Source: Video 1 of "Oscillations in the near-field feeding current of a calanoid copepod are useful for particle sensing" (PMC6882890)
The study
The authors film freely swimming, untethered adult copepods, Leptodiaptomus sicilis, caught in Lake Michigan, together with suspended particles. They analyse the motion of the mouth appendages and of the surrounding water, and ask what information about food particles the animal could obtain.

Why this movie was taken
To observe an animal that is not tethered, since tethering may change its behaviour. Animals were kept in a 125 mL aquarium at 20 °C, after 2 h of acclimatization. Tracer particles 15 µm in diameter were added to make the flow visible. The paper reports filming at 500 Hz, but the playback speed of this file is not given, and many of its frames are repeats. It is a single panel; the first frame resembles the paper's lateral view. No fluorescent marker is described, and the red background is not explained. No clock or scale bar is visible; the calculations use a prosome length of 1 mm. The caption says only "Video 1", so the exact sequence is unsure.

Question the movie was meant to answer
How do the copepod's body and appendages move while it swims freely, and how, if at all, do nearby particles move?

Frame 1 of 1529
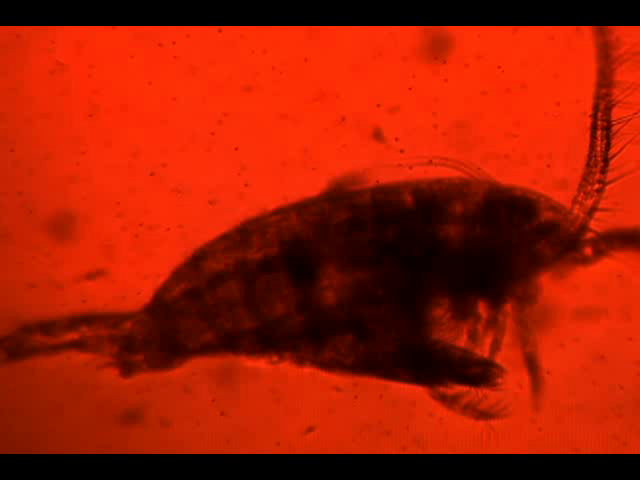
The animal is an adult calanoid copepod, seen from the side with its head toward the spread antennules and its narrow urosome trailing behind the muscular prosome. In calanoids generally, the second antennae, mandibular palps, maxillules and maxillipeds beat tens of times per second, drawing water past the head and often propelling the animal slowly as well. The maxillae help capture and handle food, while setae on the antennules and mouthparts detect fluid motion and chemicals. The thoracic swimming legs stay folded until they power a jump. Filming it untethered tests how these limbs move, and how water and particles respond, when thrust and drag are free to move the body.

Here the copepod is probably cruising or feeding rather than jumping: one antennule is held out from the head with its setae spread, and the stout bundle pointing forward under the prosome is most likely the folded swimming legs. The mouthparts hang below the head, several blurred by motion or defocus, and the fine setae arching over the back may belong to a second antenna. Small particles, probably including tracers, surround the animal, but one frame cannot show whether limbs are beating or water is flowing. The dense tissue, seen in transmitted light, hides most internal organs.

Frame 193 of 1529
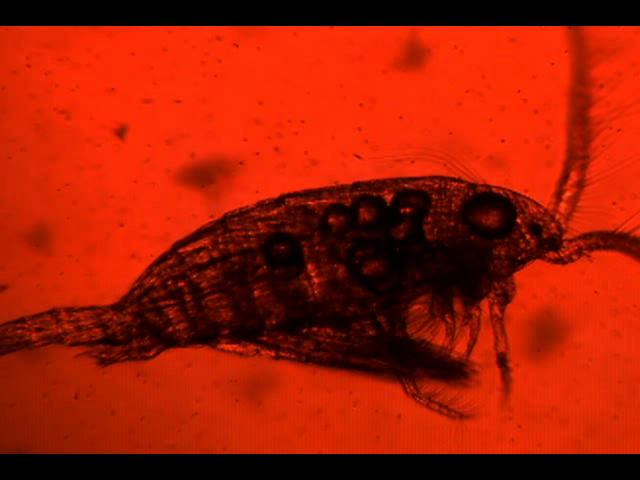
The copepod is beating its feeding limbs while its swimming legs stay folded, so this is pumping and perhaps cruising, not a jump. About 13 beats pass, one every 14 to 15 frames of the file. In each, the long limb below the head hangs down, sweeps back to the leg bundle, tucks, then reaches forward again, while the setae over the back rise and sweep rearward. The shared rhythm supports their belonging to the second antenna. A limb below the leg bundle, probably a maxilliped, also swings once per beat, while the comb-like setae, probably on a maxilla, keep a similar arrangement. If the file shows a 500 Hz recording, this is at least about 34 beats per second, more if frames are repeated; another calanoid, Centropages, beats at roughly 50 [PMC10336373].

A sharp particle passes rearward by about half a prosome length relative to the body, so water and animal are moving past each other. Feeding current, swimming or both could produce this.

The prosome has also come into focus, showing segmental muscles and round, refractile droplets, probably stored lipid; these were revealed, not newly formed.

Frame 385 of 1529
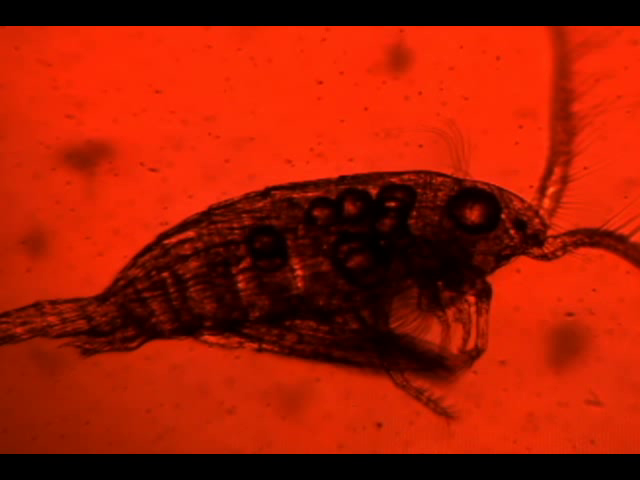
The copepod keeps pumping with a repeating, coordinated limb cycle and makes no jump. The long limb folds back to the swimming legs, reaches forward, hangs down and folds again about 13 times, at the same rate as before, so the rhythm is steady. The neighbouring mouthparts fold and splay with it. The dorsal setae rise as this limb folds and lie rearward as it reaches, supporting one shared rhythm; the probable maxilliped also shifts between poses. The setae bend along their length, probably because water drag loads them.

The water moves unevenly around the animal. A defocused particle over the back slides rearward by roughly a quarter prosome length relative to the body, while two below the head and legs shift slightly forward. Uniform swimming through still water cannot explain these opposite directions, so a limb-driven flow probably contributes, though the particles may lie at different depths and background circulation remains possible. The body itself shifts slightly tailward in view, giving no sign of strong forward propulsion unless the camera moved.

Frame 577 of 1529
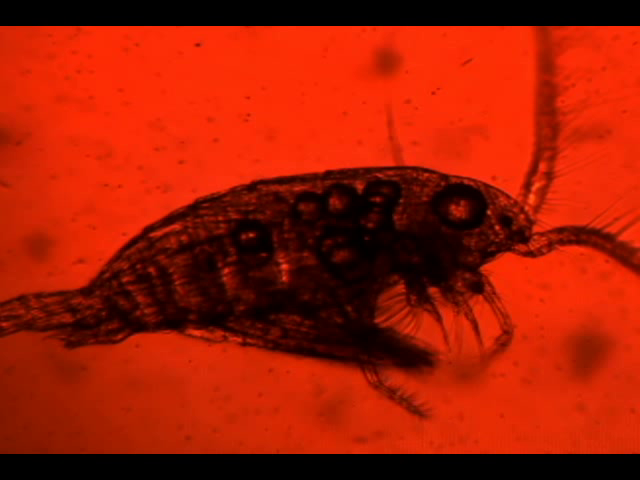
The copepod keeps the same feeding beat for about 13 more cycles, again without a jump, and its limbs change shape as well as angle within each stroke. The long limb, probably the second antenna, reaches forward with its tip bent back, straightens ahead of the head, then swings down and folds toward the legs. At this small scale viscosity is strong, and such an asymmetric path can pump water where simply retracing the same path would largely cancel.

The dorsal setae sweep rearward as a narrow bundle while the ventral limb reaches forward, then return fanned out. This opposition fits two branches pivoting on one antenna. The probable maxilliped also bends and extends.

Above the back a blurred particle again drifts rearward, while those below move forward, so the shear persists. None is seen captured, and the body only slips slightly tailward, giving little sign of forward cruising.

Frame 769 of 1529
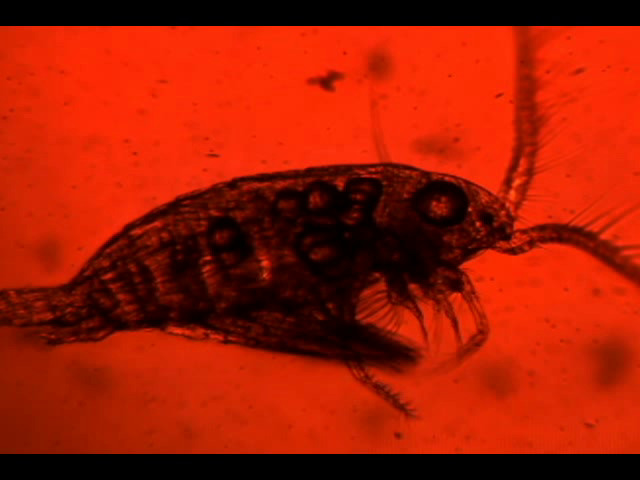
The copepod completes about 13 more feeding beats at an unchanged rate, and the stroke's asymmetry is now clearer. The probable second antenna straightens far forward, sweeps back nearly straight as it passes below the head, folds against the swimming legs, then returns forward with its tip bent. An extended rearward sweep and a compact return would drag more water back than forward. Neighbouring mouthparts splay and gather with it, while the dorsal setae move in opposition, lying flat along the back before rising again.

A sharp, irregular clump enters above the antennule and slides rearward about a quarter prosome length relative to the body, angling toward the back. Its steps stay similar while the limbs reverse, suggesting nearly steady flow at that distance from the limbs. Strongly defocused particles barely move or drift forward, so the earlier dorsal–ventral contrast may partly be a depth difference. The clump bypasses the mouthparts with no visible response. The body again slips slightly tailward, without jumping.

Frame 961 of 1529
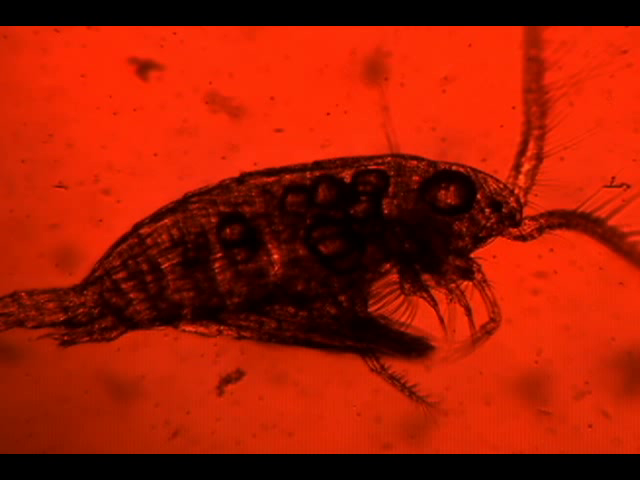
The copepod sweeps a large clump past its limbs and then breaks its steady beat with about four kick-like strokes, the first departure from steady pumping. The clump drifts in from ahead and below, reaches the tip of the probable second antenna (frames 859–865) and moves back with that limb's stroke to the tip of the folded swimming legs. It passes out of sight behind them and shows beneath their base by about frame 886, at about twice its incoming speed. The feeding limbs are still making ordinary strokes then, so one of these, or flow close to it, probably carried the clump past.

The kicks come afterwards, from about frame 892 to 946. The leg bundle tilts down and returns four times while one probable maxilliped swings backward beneath it and another reaches forward above it. They repeat about every 12 frames rather than 14 to 15, and the feeding limbs keep this faster rhythm. The clump meanwhile lingers against the leg base, sliding rearward slowly, and comes clear near frame 931. The kicks may help free it or clean the limbs, but they did not start its passage. Contact is not resolved, so touch, near-field flow or chemicals could have triggered them.

The body moves forward by about 5% of prosome length during the kicks, against its earlier tailward slip, while a defocused particle stays put. This fits net rearward thrust, not a jump. The legs and maxillipeds then rest as pumping continues. The dorsal clump kept sliding past without such a response, suggesting that position near the limbs matters.

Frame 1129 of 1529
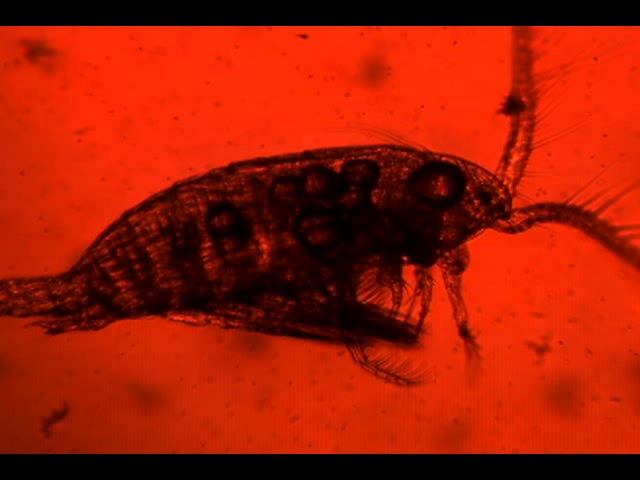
The copepod has settled back into steady pumping, and its feeding current now brings new clumps toward the head. A dense clump enters ahead and dorsally, curves ventrally and speeds up by about a third as it nears the antennule, as expected where flow converges on the limbs. By the end it overlaps the antennule, but contact is unresolved and no kick follows. Another clump approaches below the head, near the reach of the probable second antenna.

That antenna makes about 11 or 12 full beats, with the dorsal setae and the probable maxilliped in the same rhythm. The beat has returned to one per 14 to 15 frames, so the faster kicks left no lasting change in pace, and the legs stay folded throughout.

The earlier clump, now clear of the legs, drifts rearward and away from the body, gradually slowing. Viscosity would stop a coasting particle almost at once, so it is probably riding water that slows with distance from the limbs. The body's tailward slip resumes.

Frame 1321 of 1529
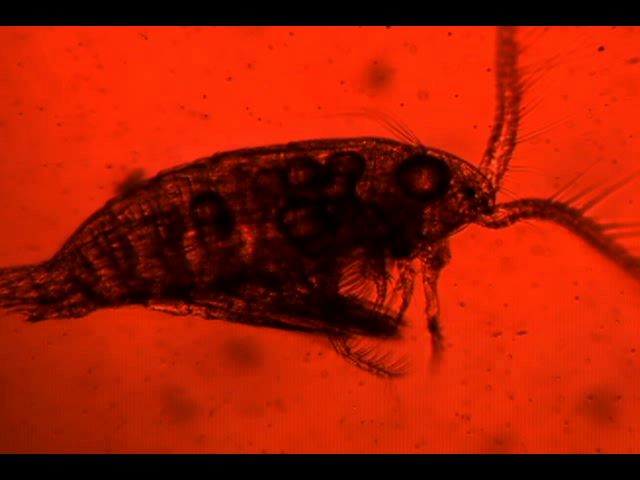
The copepod keeps pumping, about 13 beats, without a jump or another bout of kicks, although two clumps pass close to its sensors and limbs. The dorsal clump leaves the antennule and heads rearward toward the back, so the earlier overlap was not lasting attachment. It disappears near the back, and a blurred clump later emerges from the rear dorsal margin. That timing fits one clump carried behind the body at fairly steady speed, though its identity is uncertain. Lack of response does not show that it went undetected.

The ventral clump is drawn past the sweeping tip of the probable second antenna over several beats (about frames 1140–1210), curving slightly dorsally and losing focus. It reaches the tip of the folded swimming legs and is lost from view behind them by about frame 1243. Being out of focus, it probably lies nearer or farther than the limbs seen sharply; no capture is visible. The legs stay folded and the probable maxillipeds keep their usual swing, unlike during the earlier kicks. Size, contact or depth may explain the difference.

The earlier clump leaves view rearward, and the body again slips tailward by about 4% of prosome length.

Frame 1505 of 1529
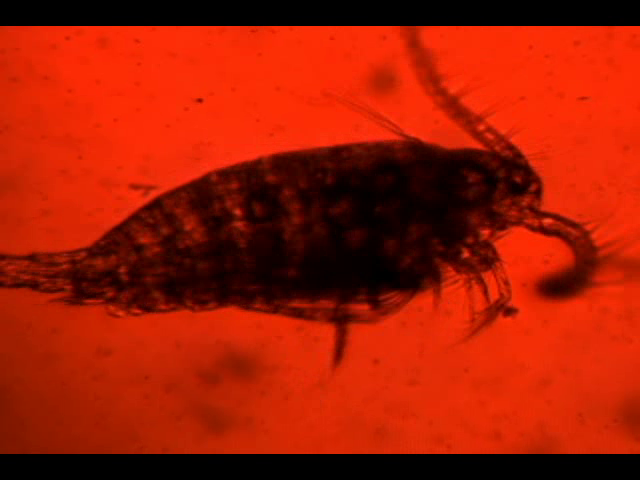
The copepod breaks off steady pumping with a second bout of kicks and runs straight from it into an abrupt whole-body manoeuvre, perhaps a small hop or the start of a jump. At first the feeding limbs keep cycling with the swimming legs folded. The clump behind the back rides rearward, and a blurred two-lobed shape drifts out from beneath the leg base after frame 1333, probably the ventral clump carried past uneaten.

From about frame 1450 the leg bundle tilts down four times, about every 12 frames, with one probable maxilliped swinging back beneath it and another reaching forward above it, as in the earlier bout. No clump is seen among the mouthparts as this starts, but a new one has just appeared overlapping the ventrally held antennule (about frames 1444–1450), still well ahead of the mouthparts. The antennule may have sensed it, though spontaneous kicking is possible. The body edges forward by about 4% of prosome length during the kicks. The kicking posture therefore may not be specific to pushing particles away.

By frame 1501 the clump lies at the second antenna's tip. One antennule then leans back, the other curls ventrally, and the forward-pointing leg bundle is gone, probably swung rearward in a stroke. The prosome advances about another 10% of its length while a defocused particle above stays put, so the animal moved. It also blurs and its droplets fade, suggesting a roll or depth shift.

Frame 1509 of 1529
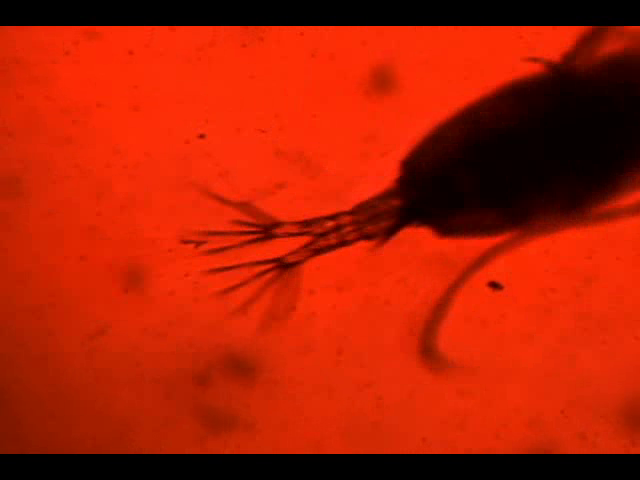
The copepod jumps, settling the earlier doubt between a small repositioning and the start of a jump. The feeding posture collapses: fine, setose limbs lie back along the rear prosome while others still point ventrally, probably swimming legs caught at different phases of a rearward power stroke. In calanoids these legs beat in sequence from back to front, which this pose fits but cannot prove. Both antennules sweep back beside the body, reducing drag.

The rear of the prosome advances about 70% of a prosome length and the head leaves view, while a defocused particle stays put. The body also pitches dorsally and probably rolls or yaws, since it foreshortens and both caudal rami spread side by side.

Water follows: a forked particle above the tail moves forward and ventrally, while the clump near the mouthparts, left behind uncaptured, shifts dorsally. Such convergence fits wake water filling the vacated space. Escape from the clump and spontaneous relocation both remain possible.

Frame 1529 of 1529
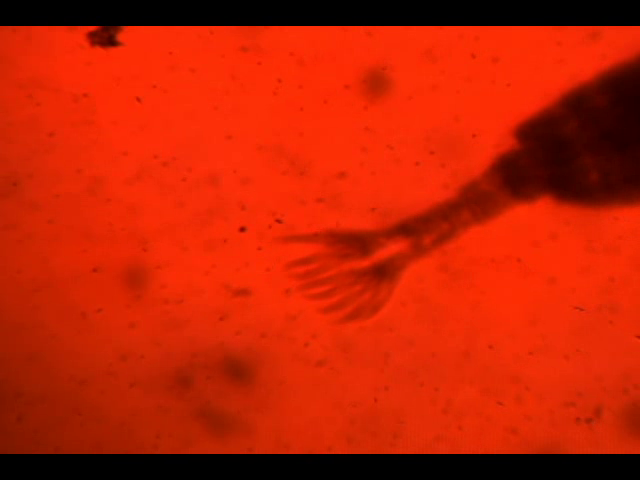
The jump is ending: thrust has probably stopped, and drag is braking the copepod. The rear of the prosome advances quickly, then slows to about a quarter of its initial rate while the distant defocused particle stays put. The blurred setae splayed beside the tail, possibly tips of the swimming legs, disappear, so the legs have probably folded forward again, though they are not seen doing so. The antennules follow the body out of view. The slow, fairly steady advance that remains could be drift with the wake or renewed swimming; the feeding limbs cannot be seen.

The caudal setae briefly look short and hooked, then stretch back as a broad fan. Wake water overtaking the braking tail could bend them, but urosome flexion or a tilt toward the viewer could look the same. The body continues to pitch dorsally and drifts out of focus.

The wake outlasts the power stroke. The forked particle follows the tail and nearly stops, while another curves forward and continues ventrally. The clump near the mouthparts is lost from view almost at once, close to the prosome and the trailing antennule, with no capture seen; a smaller particle then slides tailward along the ventral prosome.

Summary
The copepod feeds by pumping: its limbs beat in viscous water, the probable second antenna reaching with a bent tip and sweeping back extended, an asymmetric path that can drive net flow. The setae over the back move in opposition, while the swimming legs stay folded. The beat is steady, one per 14 to 15 file frames, about 60 beats before the first interruption. During this pumping (frames 1 to about 890) the animal travels little, slipping slightly tailward, as particles pass rearward. A clump meets the probable second antenna (859–865), is swept past the legs during ordinary beats, and then about four kicks of the leg bundle and probable maxillipeds follow (892–946), faster than the feeding beat, as the body moves forward by about 5% of prosome length. Pumping resumes at its old rate until about 1447, and two more clumps pass without a visible response. A second bout of four kicks (1450–1495) leads straight into a jump by 1509, probably powered by the swimming legs. By 1529 the animal is slowing, and wake water has followed the tail. No capture is seen. True durations are unknown because playback speed is not given.

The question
The movie answers this largely. It shows three modes: limb pumping with a nearly stationary body, short bouts of kicks that edge it forward, and a rapid jump with the antennules swept back (1501–1529). If the file shows a 500 Hz recording, pumping runs at 34 beats per second or more, since repeated frames would make it faster; Centropages beats at roughly 50 [PMC10336373]. Nearby particles do move: most in-focus ones pass rearward, one accelerates while curving toward the head (961–1129), and wake particles follow the jump (1509–1529). Above the back the flow is nearly steady within each beat. The feeding limbs probably drive much of it, but some defocused particles moved forward, and depth is unresolved. One defocused particle shifted tailward much as the body did between frames 1 and 577, so background drift or camera motion may explain part of the slip.

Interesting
First, one clump that met the limbs was followed by kicks, while others passed without any (859–1321). The kicks began after the clump had reached the leg base, so they may clear the limbs rather than throw the clump away. I am confident of the order and unsure of the purpose and cue. Offering beads matched in size, with and without algal coating, and tracking them in three dimensions would separate touch from chemistry.

Second, the same four-kick bout, at about 12 frames per kick, occurred again just before the jump (1450–1495), with no clump visible among the mouthparts but one near an antennule. It could be a shared cleaning or alerting routine that sometimes escalates to a jump. Confidence is low, with two bouts. High-speed filming of many spontaneous and stimulated jumps would test it.

Third, large round droplets fill the dorsal prosome (577, 961). They are probably lipid stores, which could offset weight and so influence how the animal hovers while pumping. I am fairly confident of lipid, but the hovering role is a guess. A neutral-lipid dye, plus sinking rates and posture in fed and starved animals, would test both.

